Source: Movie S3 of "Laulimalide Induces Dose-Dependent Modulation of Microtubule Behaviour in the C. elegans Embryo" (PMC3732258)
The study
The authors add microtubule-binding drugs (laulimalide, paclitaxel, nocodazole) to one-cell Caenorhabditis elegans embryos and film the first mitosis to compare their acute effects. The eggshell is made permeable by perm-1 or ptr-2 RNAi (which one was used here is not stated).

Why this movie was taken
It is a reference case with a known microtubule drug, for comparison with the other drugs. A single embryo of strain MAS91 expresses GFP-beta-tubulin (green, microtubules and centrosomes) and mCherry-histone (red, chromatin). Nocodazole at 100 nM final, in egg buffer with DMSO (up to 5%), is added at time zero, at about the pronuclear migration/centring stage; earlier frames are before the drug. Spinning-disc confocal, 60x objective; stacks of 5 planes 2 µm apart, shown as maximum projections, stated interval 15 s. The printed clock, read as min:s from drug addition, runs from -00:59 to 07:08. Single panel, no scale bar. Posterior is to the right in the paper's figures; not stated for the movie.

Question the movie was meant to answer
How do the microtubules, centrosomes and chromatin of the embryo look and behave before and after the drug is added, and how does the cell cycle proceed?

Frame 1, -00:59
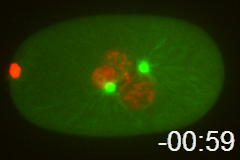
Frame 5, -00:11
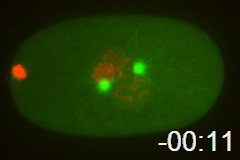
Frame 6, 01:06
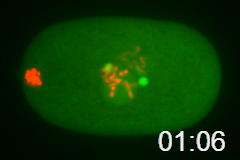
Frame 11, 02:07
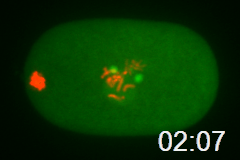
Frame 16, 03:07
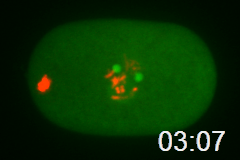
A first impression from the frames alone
The post-drug embryo looks like a mirror image of the pre-drug one, so the tubulin-rich domain may not be the large pronucleus that opened first. Between -00:11 and 01:06 the centrosome axis reverses its tilt and the embryo outline flips: the side that tapers toward the end away from the polar body changes over. Centrosome spacing and positions along the long axis barely change. Flipping frame 5 about the long axis puts the large, early-opening pronucleus where the fine, dim threads lie afterwards. The other two masses fall near the bright rods and the tubulin domain. Inference: the notes treat the domain as a remnant of the large pronucleus, but a roll (or an image flip in assembling the movie) assigns it to a later-opening mass. Tubulin retention, residual streak and condensation would then each belong to a different nucleus than assumed.

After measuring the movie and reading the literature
Embryo image is mirrored across drug addition
In this one film, the embryo picture before nocodazole and the picture after it are near mirror images, so the tubulin-filled zone seen afterwards most likely comes from a smaller nucleus that opened later, not from the large pronucleus that opened first.

First, what cannot be shown: whether the embryo rolled or the image was flipped. That needs the raw stacks; a substitute test on camera background failed its own control. Everything below concerns one embryo and one gap.

Before the drug there are three chromatin masses: a small bright nucleus on the left, an upper mass, and a large pronucleus at lower right. The large one opens first: its green signal goes from exclusion (-15.7) to slight excess (+6.8) over five frames. After a 77 s gap, bright rods lie at left and below, within or beside a round tubulin-rich domain, and dim threads lie at upper right. Read by position, the domain would be the large pronucleus.

The pixels argue against that. The centrosome axis goes from -25 to +22 degrees with spacing unchanged, 37.6 and 37.7 px. Mirroring about the long axis predicts both centrosomes within about 2.5 px. With centrosomes aligned, mirrored chromatin correlates with frame 6 at 0.92-0.95, and a plain 47 degree rotation at 0.40-0.49. The mirrored upper mass lands 2 px from the domain with overlap 0.85; the mirrored large pronucleus lands on the threads, more than 30 px away. The same test gives 'unmirrored' within the pre-drug and post-drug frames and across the gap in the paclitaxel and 100 nM laulimalide movies, 2 of 2 informative controls; in the 50 nM laulimalide movie neither model fits.

Three measurements speak against or weaken this. The outline is nearly indifferent (0.60 against 0.72 px; some frame pairs reverse). Without the bright left nucleus, the margin shrinks to 0.95 against 0.94 at the coarsest blur, 0.73 against 0.68 at the finest. The domain's radius, 17 px, suits the large pronucleus at least as well. I therefore put the mirror relation at 0.88 and in-plane rotation at 0.08.

Seen: a mirror relation. Inferred: the domain belongs to the upper, later-opening mass. Untested: the cause, and which nucleus owns the residual streak or condenses when.

The passages read do not mention it. Figure 1 shows the same reversal; the plotted quantity, centrosome distance, is unaffected; Figures 3-5 hold no nocodazole embryo. Tubulin gathering in the nuclear volume, even in nocodazole, is already known (PMC11222656). What remains is a caution: nuclei in this movie should not be followed across the gap by position.

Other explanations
1. In-plane rotation of the nuclei-centrosome complex by 47 deg inside an unmoved embryo (about 0.08). FOR: fits the centrosomes by construction, turns the right way, puts the large nucleus 9-10 px from the domain (overlap 0.44-0.49) with matching radius, and fits nearly as well when the left nucleus is masked. AGAINST: chromatin 0.40-0.49 vs 0.92-0.95 at 4-6 px blur; it sends the brightest nucleus to (115,59), where only dim threads are found; the axis turned about 3 deg in the 48 s before and would have to turn 47 deg in 77 s, pass the long axis and stop, while microtubules are lost.
2. Flip in assembly versus physical roll: undecided. FOR a flip: close to exact 180 deg, brightness order kept, no roll in S2 and S4 with the same mounting method. FOR a roll: one centrosome alone becomes dimmer after the gap (93 vs 145), though a focus change would also do this. Cytoplasm gradient reverses on the left side only.
3. A different embryo spliced in (about 0.02). AGAINST: same centrosome spacing, three masses, polar body, chromatin layout.
4. Chance resemblance (about 0.02). AGAINST: control registrations prefer unmirrored.

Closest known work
Nearest: PMC3732258 (source, opened): same embryo; fibre loss and centrosome approach reported; mirroring and nuclear identity not. What is left as new is only a correction to how this movie and Figure 1 should be read.
PMC11222656 (opened, passages): soluble tubulin concentrates in the nuclear volume at envelope breakdown, also under nocodazole (oocytes, 1.2-fold), and cites Hayashi 2012 for about twofold in C. elegans mitotic embryos. Same: nature of the domain. Differs: nothing on which pronucleus. Hayashi 2012 not opened.
PMC3173474 (opened, passages): acute nocodazole in perm-1 embryos in microwells; embryos stay motionless during exchange. Differs: other mounting, no roll or flip.
PMC10488725 (opened, passages): paternal pronucleus disassembles seconds before maternal in spd-3 mutants. Same: unequal timing. Differs: mutant, no drug.

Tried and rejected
Threshold masks for the outline: spoiled by the printed clock, replaced by edge contours excluding the clock zone and its mirror. Contour controls in S2, S5, S7: edges captured by other bright structures, errors of several px, not used; S4 worked across its gap, unmirrored 0.42 vs 0.72. Cytoplasm gradients: left side reverses, right side does not. Camera-pattern test of flip versus roll: positive control failed. Several disc fits for left and upper nuclei diverged; only the stable ones are used. S5 centrosome-aligned control: neither model fits. Masked-left registration: same winner but small margin, and the mask was placed using the mirrored assignment. Residual tubulin streak: not tested by registration.

